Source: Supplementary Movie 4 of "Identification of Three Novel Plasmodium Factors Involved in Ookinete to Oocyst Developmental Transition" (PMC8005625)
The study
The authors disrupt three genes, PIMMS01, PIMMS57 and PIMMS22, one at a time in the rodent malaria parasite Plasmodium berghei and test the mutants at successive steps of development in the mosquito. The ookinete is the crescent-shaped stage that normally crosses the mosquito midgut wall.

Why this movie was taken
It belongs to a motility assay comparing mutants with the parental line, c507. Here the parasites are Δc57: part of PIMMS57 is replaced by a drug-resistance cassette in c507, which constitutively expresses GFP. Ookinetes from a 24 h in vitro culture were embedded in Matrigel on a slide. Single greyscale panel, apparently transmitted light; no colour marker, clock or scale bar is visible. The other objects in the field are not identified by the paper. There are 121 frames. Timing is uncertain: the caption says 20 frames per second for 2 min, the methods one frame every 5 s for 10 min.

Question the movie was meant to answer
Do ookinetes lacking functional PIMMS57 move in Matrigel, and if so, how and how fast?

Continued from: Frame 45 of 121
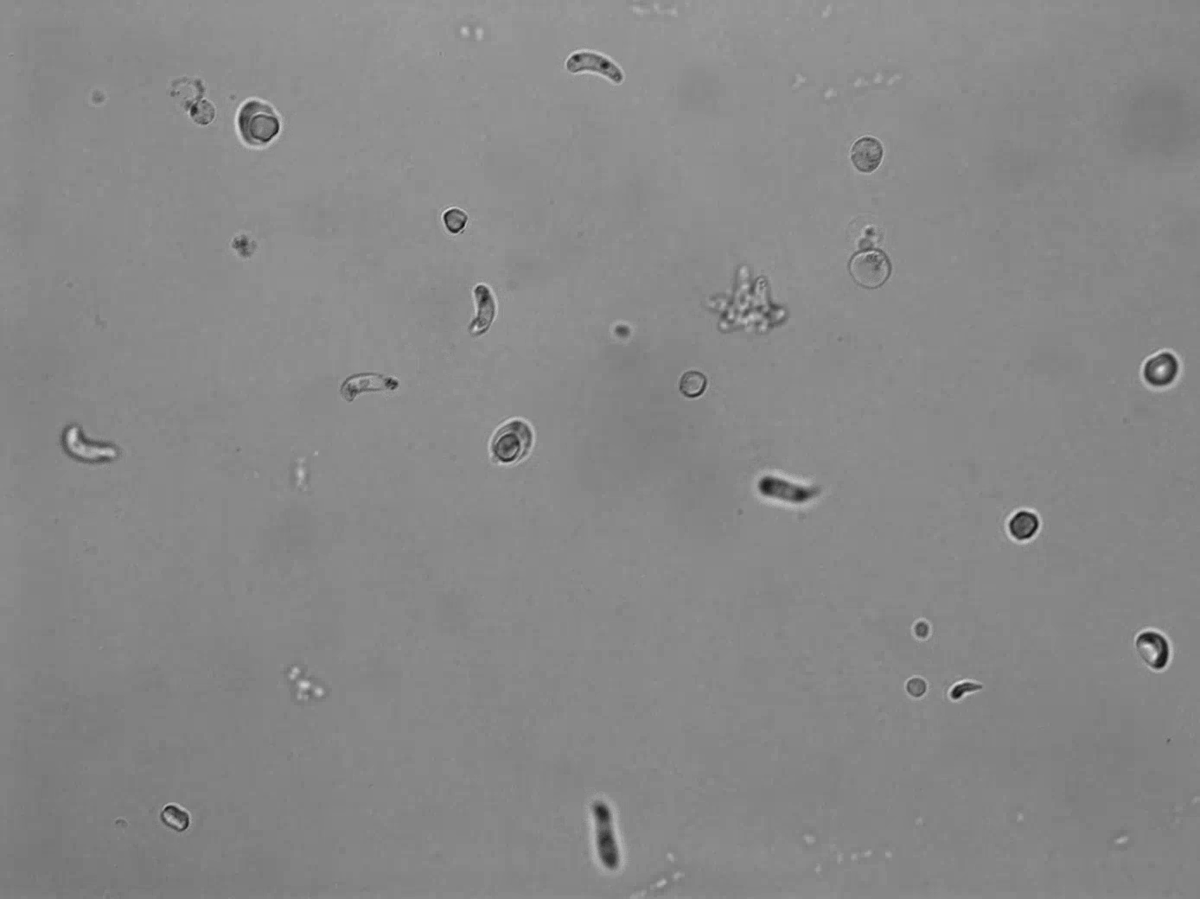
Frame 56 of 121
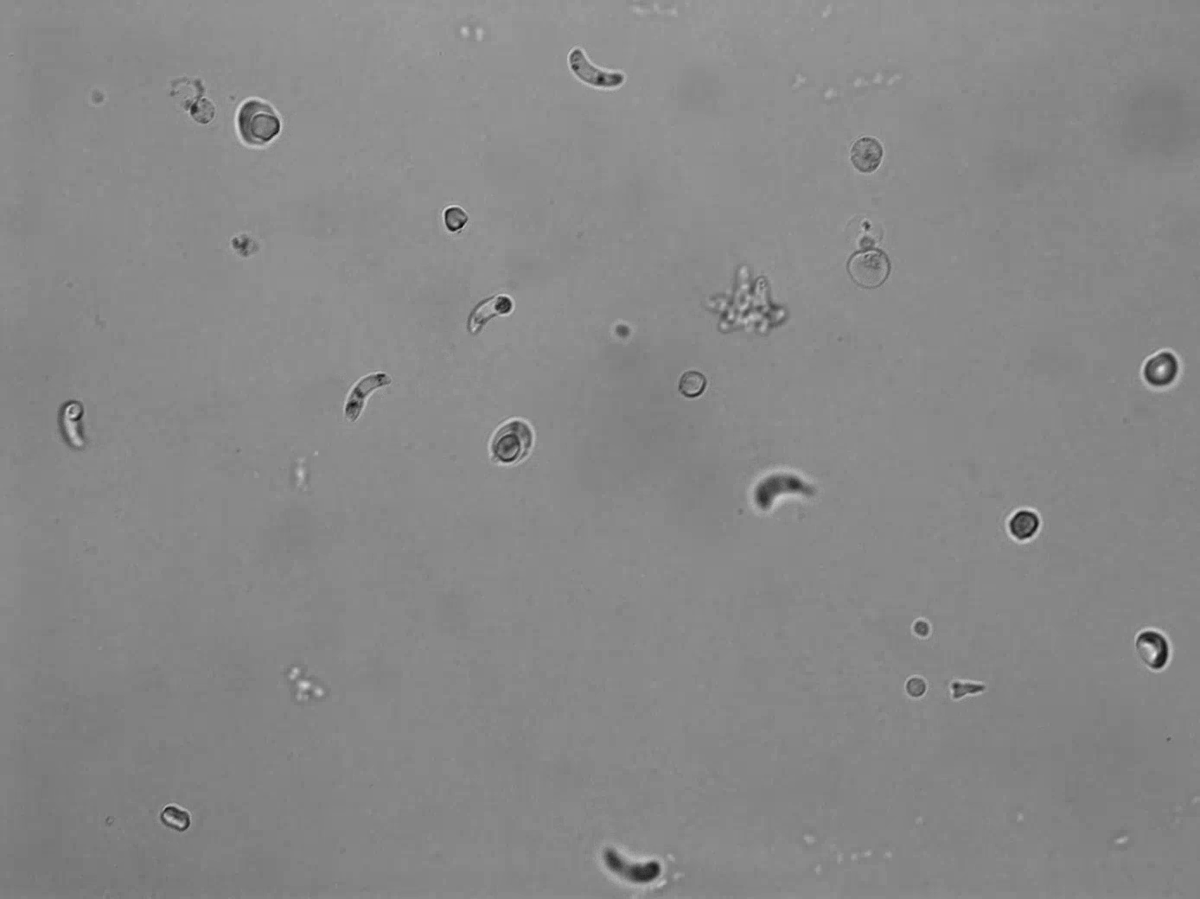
The Δc57 ookinetes keep gliding, but the fastest cell has changed: the lowest crescent, previously creeping, now travels about two-thirds of a body length. It slides front-first around its own arc, the rear following the bend already taken by the front. At 5 s per frame this is very roughly 8 µm/min, so its earlier slowness was probably poor grip rather than a weak motor.

The leftmost cell also advances, its upper end leading and the rear drawn in behind, then becomes foreshortened as the front curls through the depth of the gel. The left central ookinete extends its hook into a shallow arc with less net travel than before.

Rolling continues without much transport in others. The uppermost reverses its curve in place again, and the right central partner straightens, hooks the other way and once more shows a dark, end-on tip. That recurrence supports repeated rotation, probably with slipping adhesion. The parasite right of centre mainly re-exposes its arch, again nearly stalled.

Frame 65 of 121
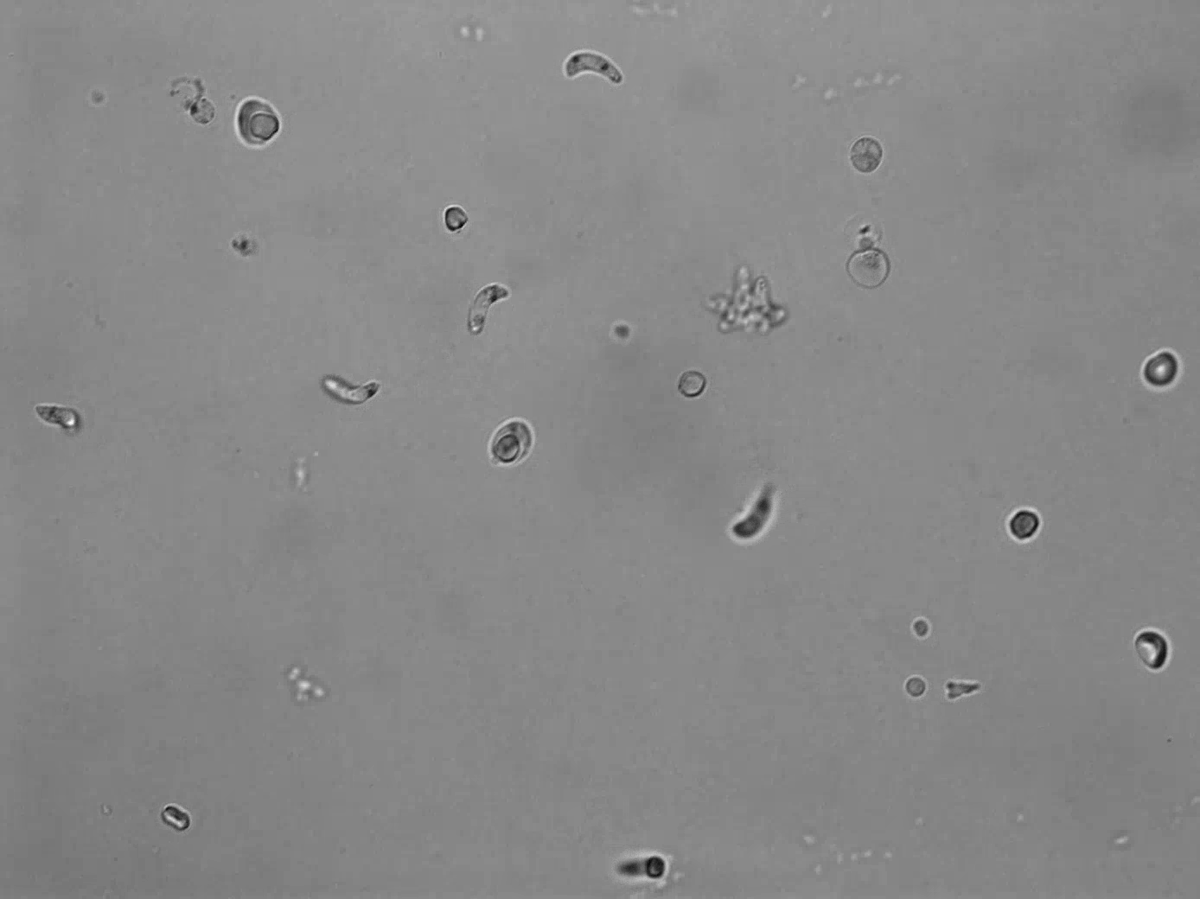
The Δc57 ookinetes now couple rolling to travel clearly. The parasite right of centre breaks its stall and glides about half a body length, blunt end first, as its arch straightens and then curves the opposite way. At 5 s per frame that is roughly 7-8 µm/min, and reversing curvature while advancing is what a rolling, chiral crescent on a corkscrew path should show.

The left central ookinete advances less, but turns sharply. Its lower, leading end swings through the gel's depth and leads off at nearly a right angle. The bend stays almost fixed in the gel as the body begins to slide through it, moving from the front toward the middle of the cell. A corkscrew-shaped cell following its own track would do this, and so could a flexing one.

The leftmost parasite's front, previously curled through the gel's depth, emerges and leads the body off at nearly a right angle, so it was steering rather than stuck. The lowest crescent now turns one end toward the viewer and stops travelling sideways; it may be moving in depth.

The uppermost and right central partner again rotate almost in place, the latter swinging its end-on tip into a side hook, so poor traction remains probable there.

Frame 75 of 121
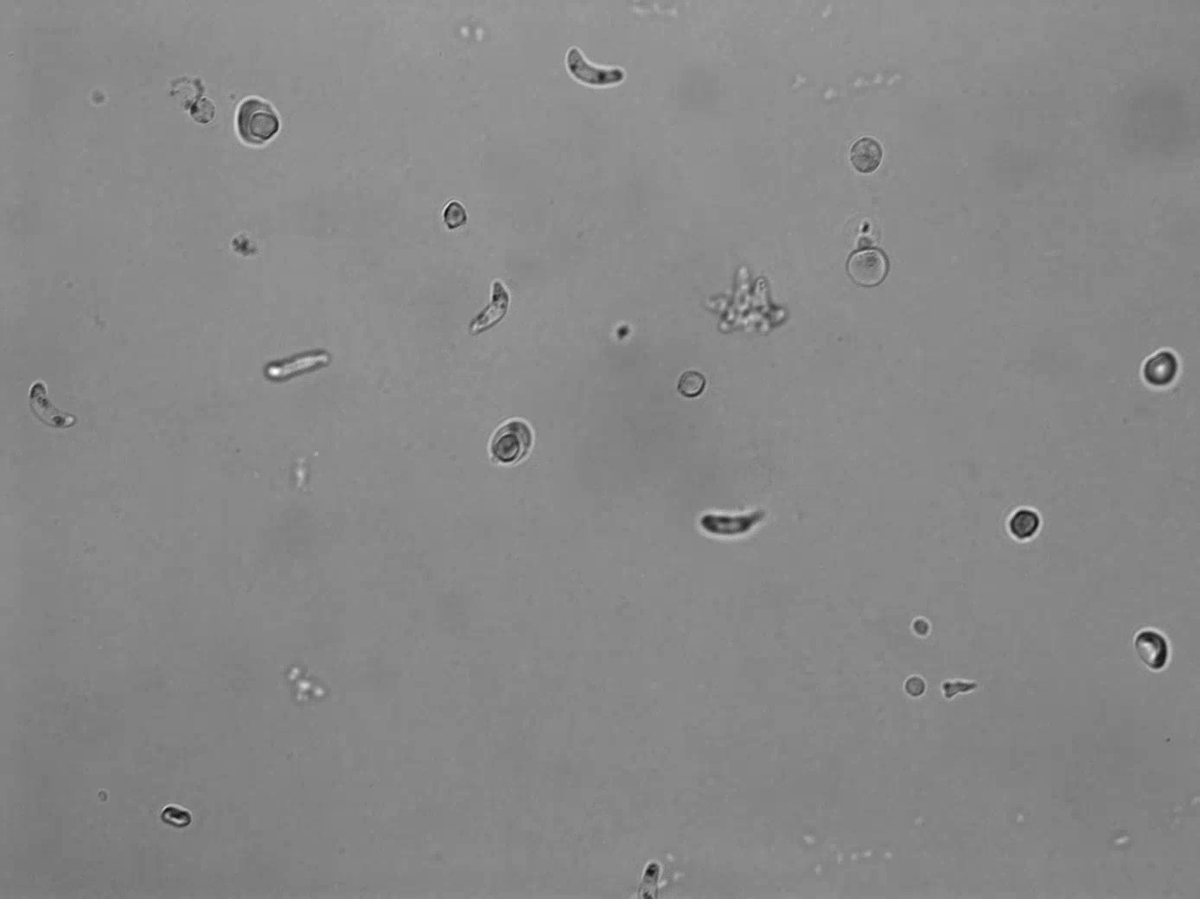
The Δc57 ookinetes still link rolling to gliding, and the left central parasite now makes one of the strongest advances so far. Its leading end, pointing away from its former partner, travels nearly a body length, mostly early on. The bend in its body reaches the trailing end and leaves through it, close to where the turn began, and the cell then goes from a straight profile to a shallow arch and almost a rod. At 5 s per frame this averages very roughly 10 µm/min. The parasite right of centre slides a little over a third of a body length blunt end first, its narrow end following the arc, and it too slows.

The uppermost crescent reverses its curve again without travelling. The right central partner passes from a side hook through an end-on tip to a hook on the opposite side. That sequence fits continued rotation with weak traction, though rocking is not excluded. The leftmost mainly swings its front, re-exposing its crescent.

The lowest parasite pivots and comes back into focus as it partly leaves the field, so its sideways stall was probably turning through depth, not lost motor activity.

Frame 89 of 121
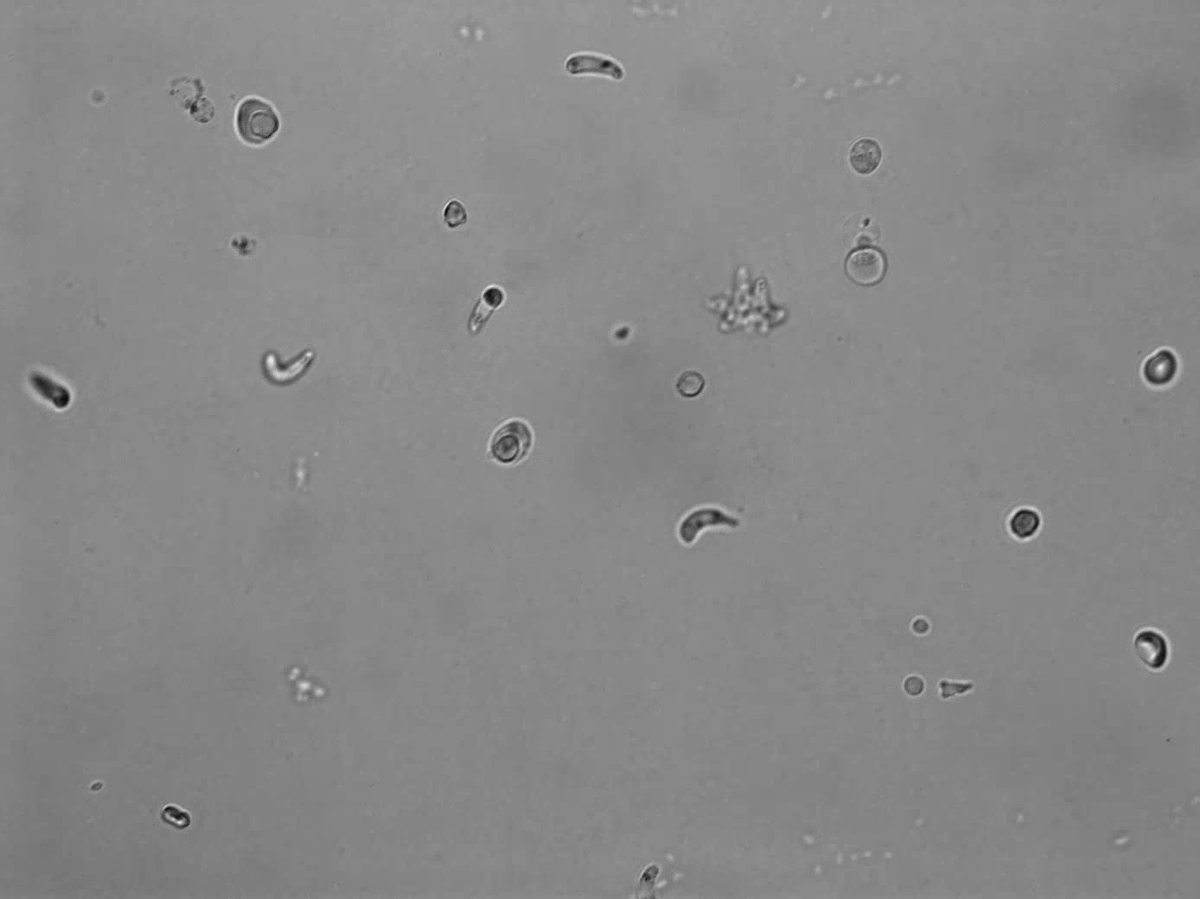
The Δc57 ookinetes keep rolling, and the right central partner now shows real rotation rather than rocking. Its hook passes through a straight profile without the dark end-on spot, reopens on the opposite side, then swings into a dark end-on tip. Straight views with and without that tip, separated by an opposite hook, fit a bent cell turning one way, still with little forward grip.

The parasite right of centre couples a half-roll to travel: its shallow curve straightens and reverses as it glides roughly 0.4 body lengths, blunt end first, about 4 µm/min at 5 s per frame. The left central ookinete, after its fast run, bends its front sharply early on, then slowly draws its rear toward the bend with little net advance, probably steering. The uppermost reverses its curve again in place.

The leftmost cell tips almost end-on, then re-extends as a dark, defocused body, so it is probably moving through the gel's depth, which sideways tracking would underestimate.

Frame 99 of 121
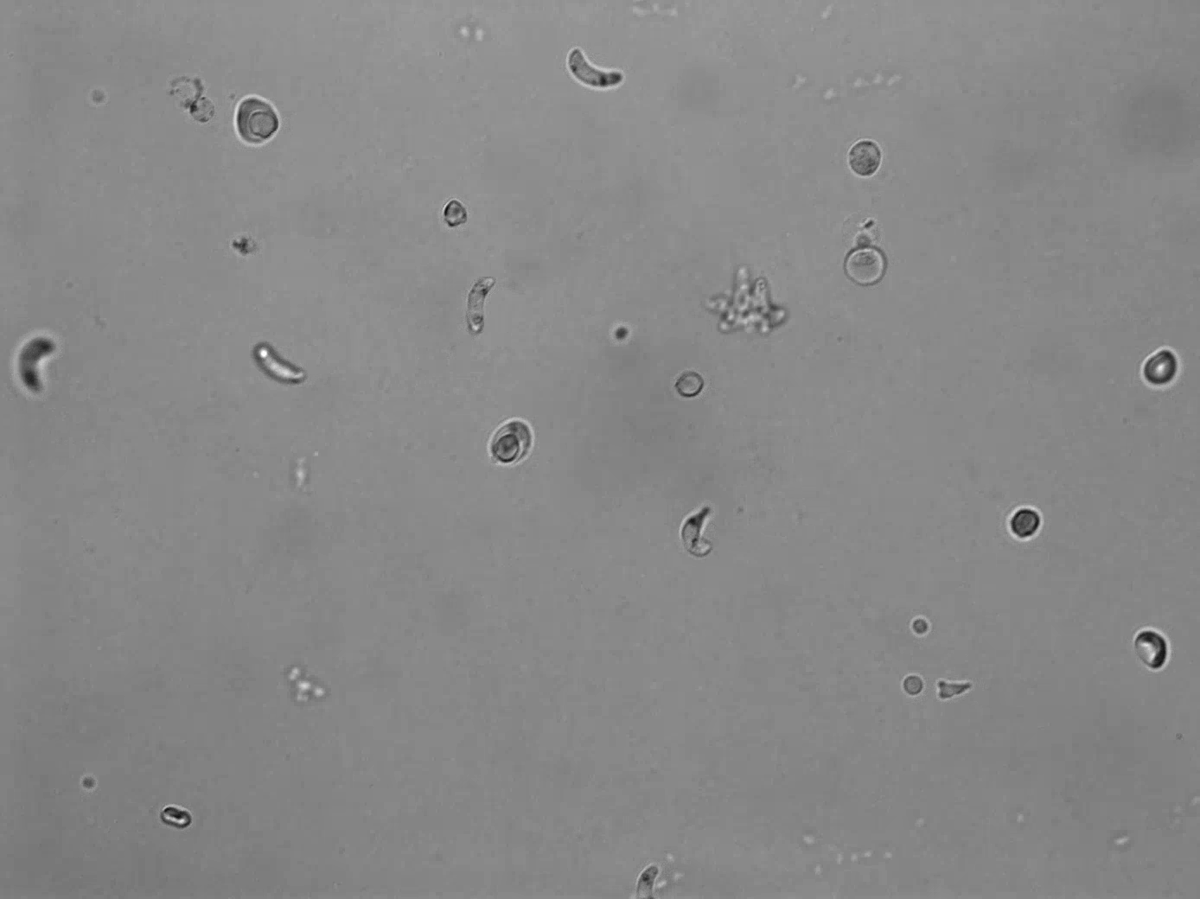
The Δc57 ookinetes keep their motors running, but several now spend the motion on turning rather than net travel. The leftmost parasite is the most mobile: after its near end-on view, it reopens into a crescent and slides around its own curve, its upper end leading by roughly two-thirds of a body length while the rear follows. It remains defocused, so some of its path may still lie in depth.

The left central ookinete slowly draws its rear round behind the bend, opening its hook into a shallow profile as the front creeps forward. This supports the steering I suggested. The parasite right of centre foreshortens, then its blunt end swings round and the narrow end is pulled in behind, a sharp reorientation with little net advance.

The uppermost cell passes through a straight profile and reverses its curve in place. The right central partner's end-on tip opens to one side, straightens, then begins to bend the other way, extending its repeated rotation with poor traction.

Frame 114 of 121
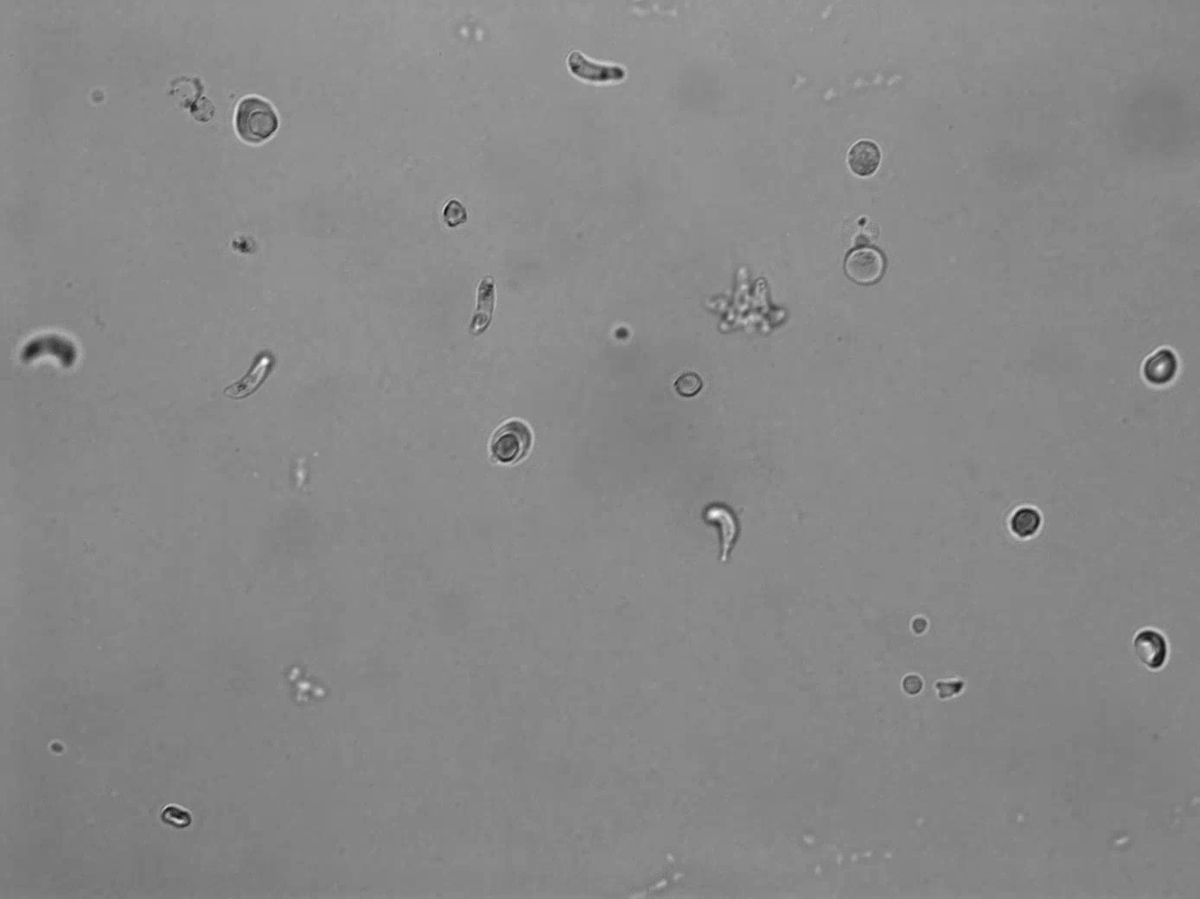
The Δc57 ookinetes are still gliding, and the left central parasite again turns sharply by sliding round a bend. Its front, pointing through the gel's depth, emerges folded back as a tight hook, then leads off at nearly a right angle. The bend stays within about a quarter of a body length of one place in the gel as it passes from front to rear, before the cell straightens. A body that flexes while front adhesions pull the rear through would do this, and other work describes ookinetes as flexible (PMC7471008). A stiff corkscrew-shaped cell following its own track could look the same, because wild-type helical paths have a pitch near one body length (PMC4286792) and would zigzag in side view. The cell's centre moves about half a body length, mostly late in the interval.

The parasite right of centre makes a U-turn, blunt end first, with the narrow end swinging wide behind. The leftmost slides around its own arc by about a quarter circle, while the lowest leaves the field.

The uppermost reverses its curve and then restores it nearly in place, a full roll in about 75 s at 5 s per frame, somewhat faster than its earlier turns of about 105 s. The right central partner also rolls with little advance.

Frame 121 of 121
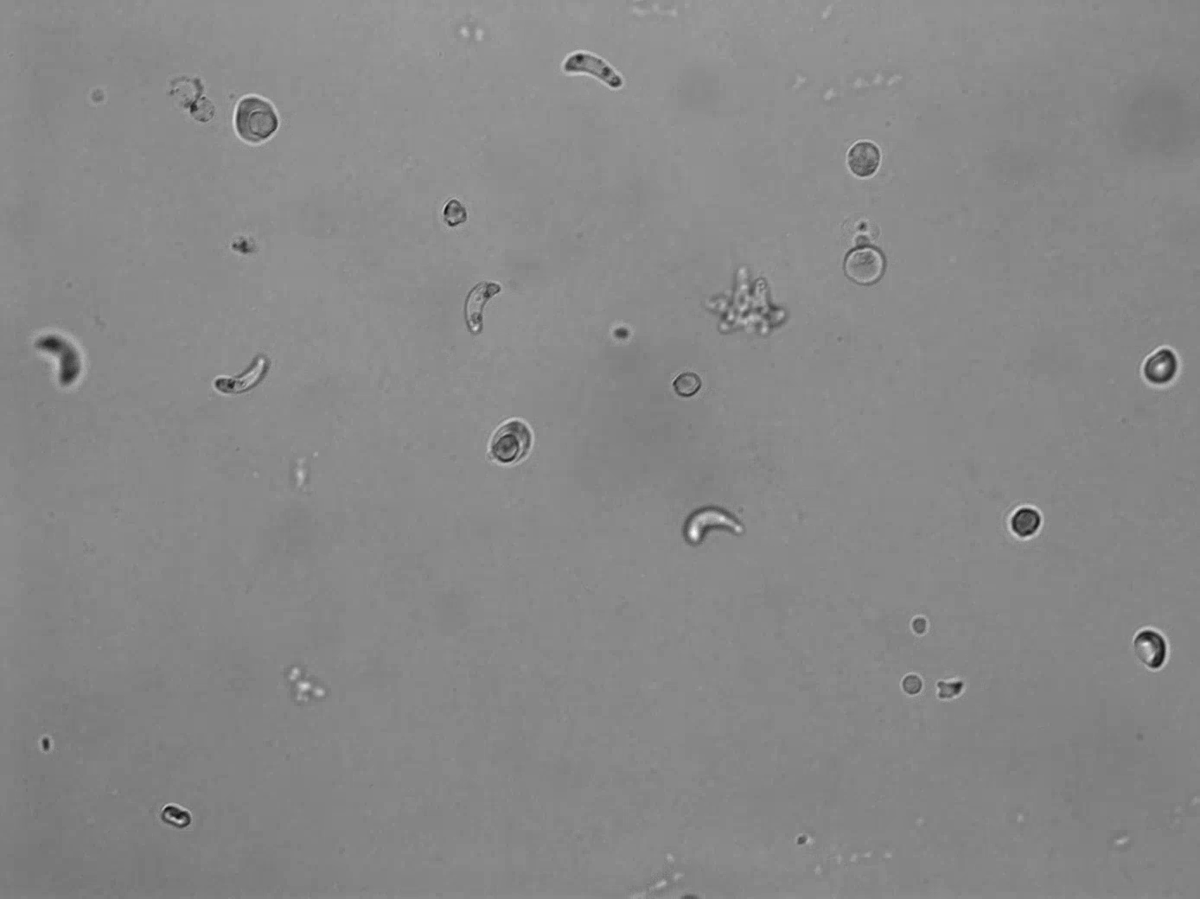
The Δc57 ookinetes are still gliding at the end, so the motor has lasted the whole recording, 10 min if frames are 5 s apart. The parasite right of centre moves on out of its U-turn, blunt end first by about 0.4 body lengths, and its narrow end is drawn round behind. The leftmost slides roughly a sixth of a turn further around its own arc.

The uppermost passes through a straight profile and reopens on the opposite side in place, so it still probably turns motor force into rotation with little forward grip. The right central partner bends out of its straight profile without travelling. The left central ookinete, after its fast run, only creeps forward as its curvature deepens. A small unidentified particle drifts near the lower edge, but neighbouring rounded cells stay put and the ookinetes move in different directions, so flow cannot explain the gliding.

Mutants lacking functional PIMMS57 can therefore glide, roll and steer. Whether their speed is normal needs the c507 tracks.

